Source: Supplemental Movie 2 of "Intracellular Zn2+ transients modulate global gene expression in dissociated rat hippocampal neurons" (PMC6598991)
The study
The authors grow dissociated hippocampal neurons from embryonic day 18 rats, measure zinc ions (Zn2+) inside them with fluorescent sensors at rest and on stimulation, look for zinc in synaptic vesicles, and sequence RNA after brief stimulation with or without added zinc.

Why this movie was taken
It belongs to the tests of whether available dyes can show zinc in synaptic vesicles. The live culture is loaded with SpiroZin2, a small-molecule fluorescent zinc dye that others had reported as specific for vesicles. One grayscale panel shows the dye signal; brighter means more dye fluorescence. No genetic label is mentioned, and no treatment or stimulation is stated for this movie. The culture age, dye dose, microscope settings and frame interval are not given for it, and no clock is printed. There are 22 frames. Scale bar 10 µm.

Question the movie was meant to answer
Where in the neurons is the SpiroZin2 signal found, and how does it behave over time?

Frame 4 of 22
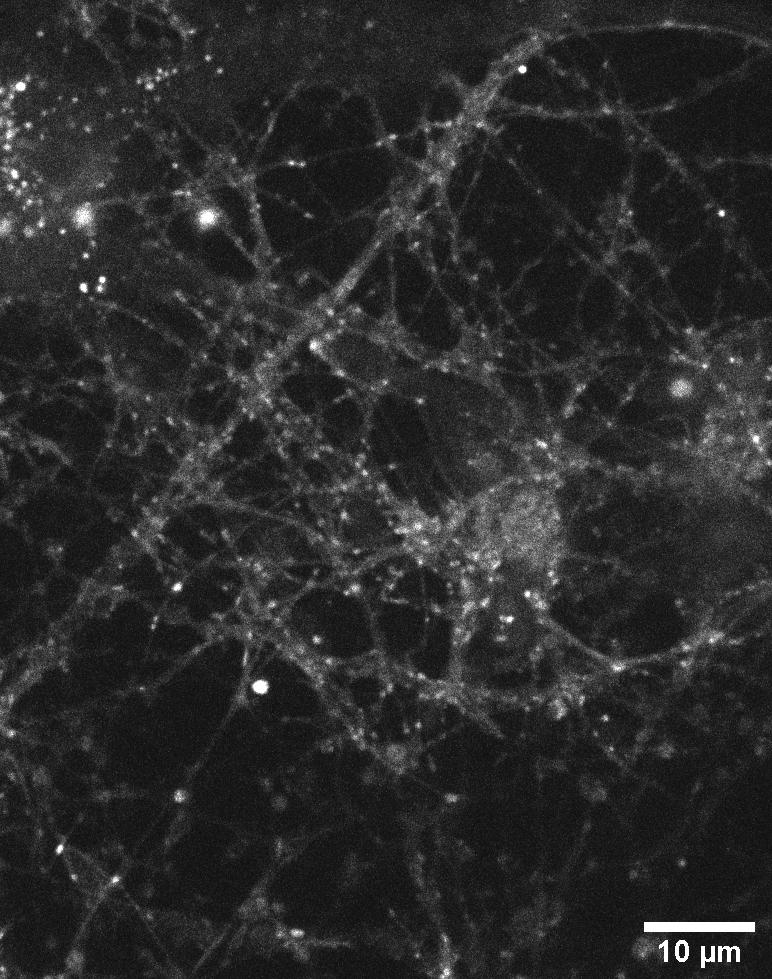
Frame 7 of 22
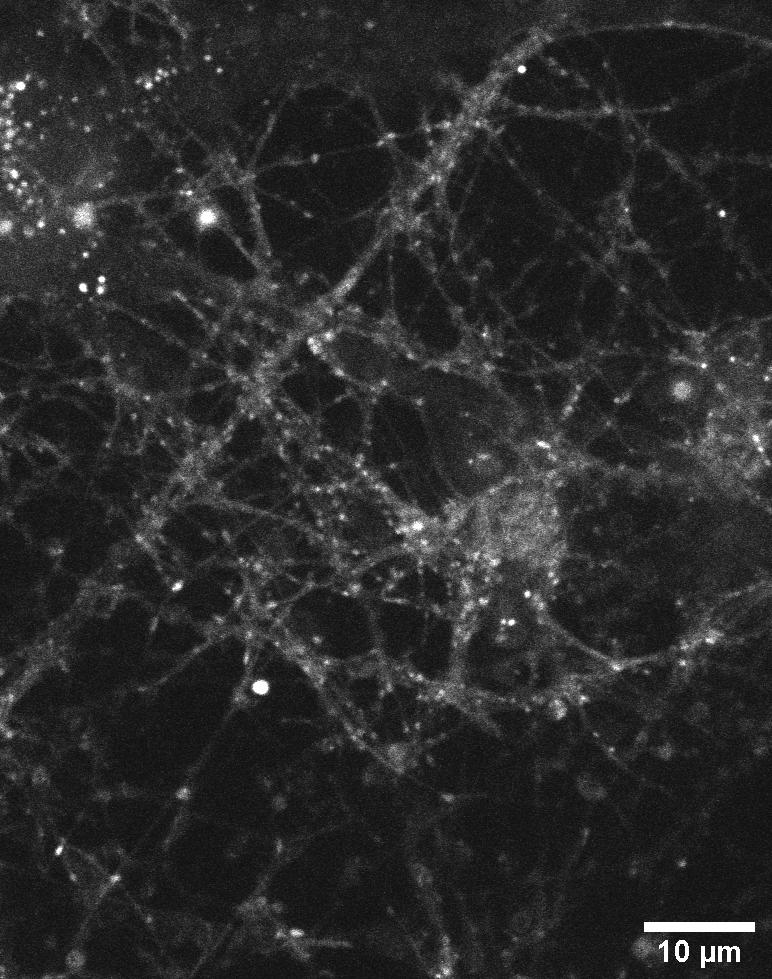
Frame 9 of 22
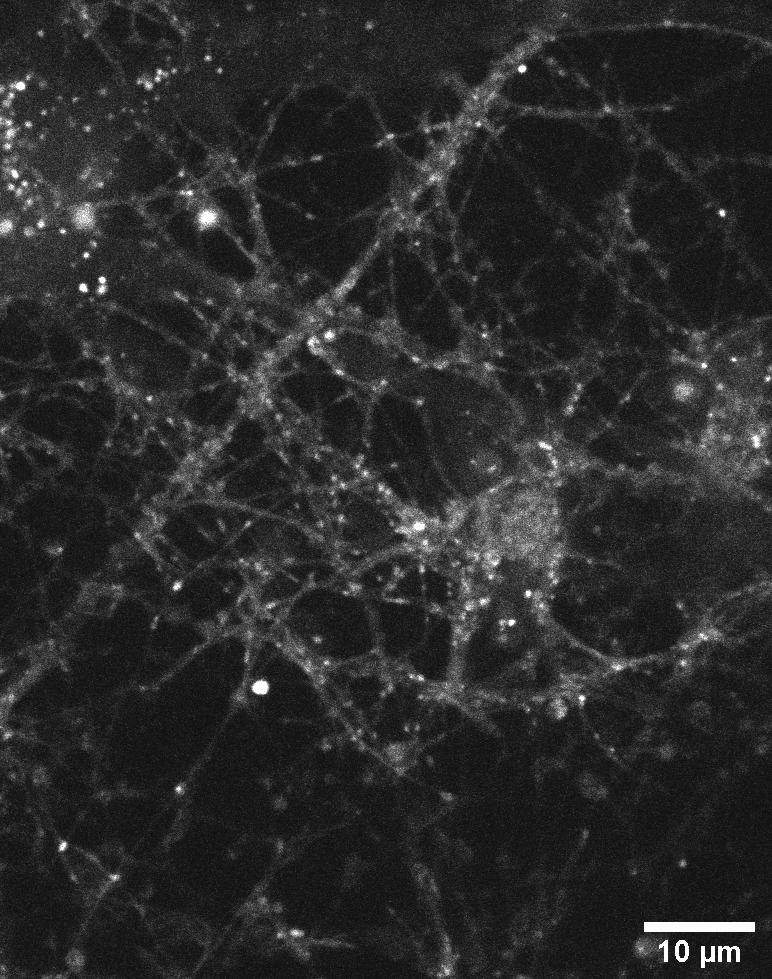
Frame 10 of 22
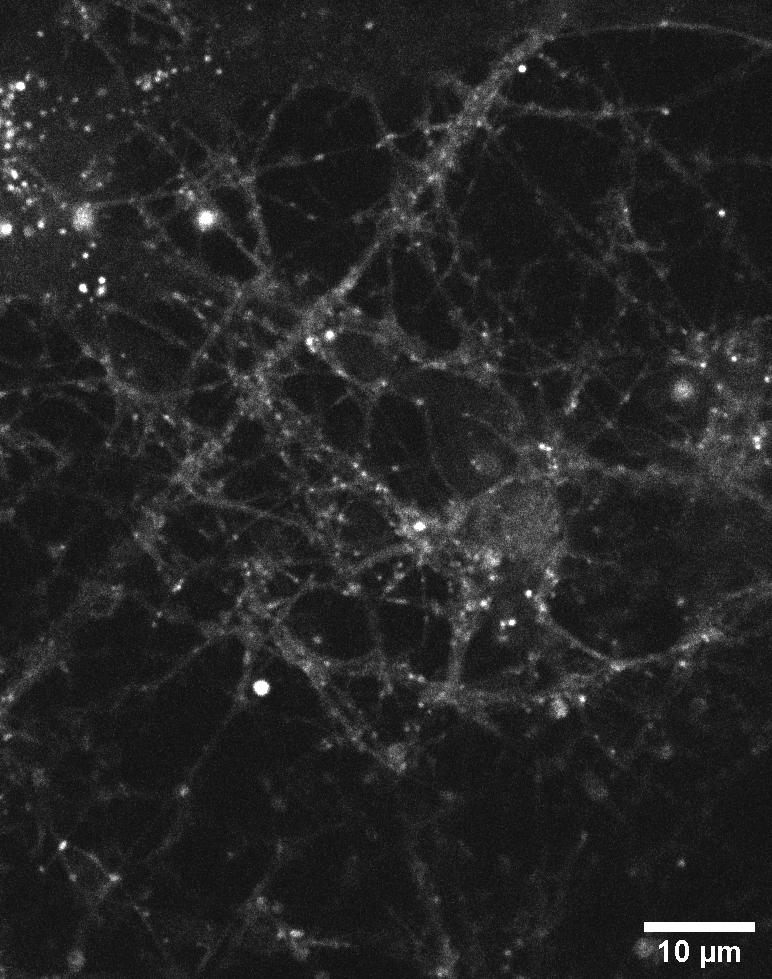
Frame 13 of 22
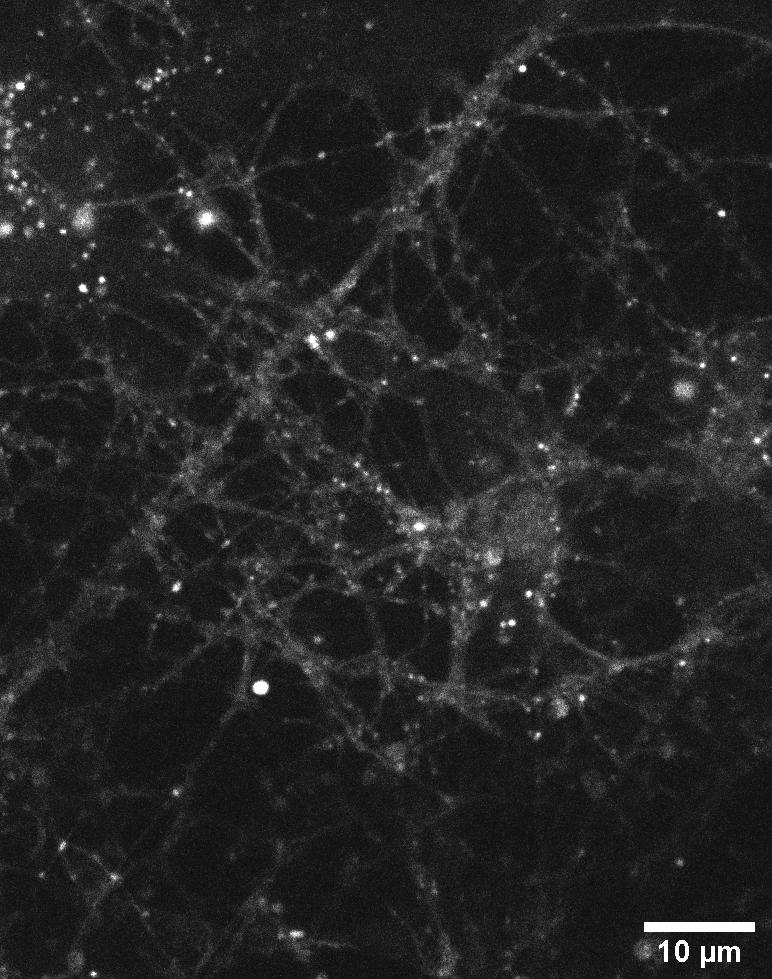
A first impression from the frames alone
A few fixed organelles gain signal before the network-wide haze falls. Seen: a punctum at the dendrite base brightens over roughly frames 4-10 and becomes one of the brightest bodies near the soma. A granule at the branch junction strengthens mainly over frames 7-10, and a spot at the upper right soma edge strengthens around frames 4-9. All then persist. My notes record the haze as nearly level until frame 9, so the gains begin before the frame-10 drop. Inference: the order argues against simple transfer of the dye lost at frame 10. Single organelles may gather zinc or trap dye, small vesicles may fuse there, or the organelles may rise into focus. Imaging light might also change their pH or zinc. Selective gain in fixed organelles could matter when SpiroZin2 brightness is read as resting zinc.

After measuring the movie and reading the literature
A few stationary zinc-dye spots brighten early
In living rat neurons stained with a lysosomal zinc dye, two nearly stationary spots at least double in brightness in place while the nearby haze stays roughly level, and one movie in a single focal plane cannot tell whether they rose into focus, merged with other lysosomes or gained zinc or dye.

What cannot be tested comes first: there is one focal plane, no clock, no lysosome marker, no zinc chelation and no second SpiroZin2 movie. The cause of the brightening therefore stays open.

What is seen is sound for two of the three named bodies. The branch-junction granule rises in net contrast from 49-65 at frames 2-3 to 142 at frame 9 and about 157 later. The dendrite-base punctum rises from 51-69 to 124 and then about 140. More than four fifths of each rise precedes the frame-10 step. Their rings barely change until then, and field haze mostly falls about 5% before dropping to about 0.77 at frame 10. The third spot, at the soma edge, is a row of granules that gains modestly and later fades. Display clipping hides the true plateaus.

The two bodies are the largest gainers among 338 followed puncta, but the tail of a wide spread: 88 of 338 gain over 20% and 36 of 338 lose over 20%.

A focus shift of the whole field is not supported before frame 10. A small axial shift of single organelles is. Both bodies brighten in place, and a neighbour 2 um from the junction body fades in place. Against this, neither body sharpens steadily.

I first favoured merging of neighbouring lysosomes. Early on, strong gainers do lie close to strong losers, even against puncta matched for density, brightness and jitter (p 0.011). One other site seems to coalesce. But no granule is seen to arrive at either main body, losses are not timed to gains (p 0.55), and the proximity is absent in two later windows and at the strictest threshold. I now put axial movement at 35%, merging at 30%, true zinc or dye gain at 25% and light effects at 10%.

The first reader's order argument holds narrowly: the early gain cannot be fed by the later drop. That drop is nearly uniform and may be an acquisition step. The suggested pH effect fits poorly with SpiroZin2's published insensitivity to pH.

The source paper mentions only compartments in cell bodies or rapidly trafficking along processes. Figures 3 and 4 and both supplements show no SpiroZin2 measurement. The nearest paper opened, PMC6177427, already warns against reading raw SpiroZin2 intensity as zinc. What is added is small: two bodies, one movie, brightening in place for an unknown reason.

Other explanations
1) Docking or fusion with neighbouring lysosome-like granules, about 30%. FOR: in the early window 16 strong gainers lie nearer to 18 strong losers than matched puncta (median 40 px, about 3.6 um; null 75 px matched for density, 0 of 3000 draws; null 58 px, p 0.011, matched also for jitter and brightness). One other site, (697,581), changes from two parts to one compact spot; the junction's left neighbour is a changing two-part cluster. AGAINST: 0 of 2 main bodies shows an arrival; gainer and nearest-loser steps are not coupled in time (median r -0.12, same as random losers, p 0.55); the proximity is absent in two later windows (p 0.85 and 0.61) and at the strictest early threshold (p 0.14); the dendrite-base box total rises, so in-plane transfer does not account for it all (85.8 to 89.7). 2) True zinc or dye gain in single organelles, about 25%. FOR: selective, in place, sustained, ring not depleted; published lysosomal range is 5.3-fold. AGAINST: no calibration; many puncta rise or fall; raw intensity also follows dye amount. 3) Light-driven change of dye or organelle, about 10%: untested; only some bodies respond. A simple pH response of the dye is disfavoured by published pH insensitivity. 4) Transfer of the dye lost at frame 10: rejected as the main source by order; that step is nearly uniform (haze about 0.77, unsaturated puncta 0.83) and may be acquisition. 5) Noise, lateral drift or display scaling: rejected for the two main bodies.

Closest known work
Nearest: PMC6177427 (opened by passages): SpiroZin2 marks late endosomes/lysosomes, has 5.3-fold lysosomal range, is insensitive to lysosomal pH, and F/Fmin should be used because raw intensity varies between cells, possibly with dye loading. Same: lysosomal SpiroZin2 signal changing over time, on treatment. Differs: cell-level measurements, mostly in perturbed HC11 cells; no single-organelle gain at rest in the passages read. What is left as new: two untreated-movie examples of single bodies brightening in place, cause unknown. PMC5026700 (opened by passages): late endosome-lysosome kissing and fusion make endolysosomes that accumulate acidotropic probes; a mechanism only, NRK cells, no zinc. PMC12332670 (opened by passages): SpiroZin2-COOH, lysosomal; no such time course in passages read. PMC10035078 and PMC11621854 (search abstracts only): late endosome/lysosome transport and positioning in dendrites.

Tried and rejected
My own first choice, local merging as the leading explanation, was lowered after a check: no arrival at either main body, no time coupling (p 0.55), and proximity of gainers to losers in only 1 of 3 windows. Also rejected: lateral drift; whole-field focus shift or tilt before frame 10; haze rise at the sites; supply from the frame-10 loss; the other movie as a control. Late Gaussian flux fits discarded because of clipping. A chosen fixed reference near (722,258) sat on no punctum and was dropped.

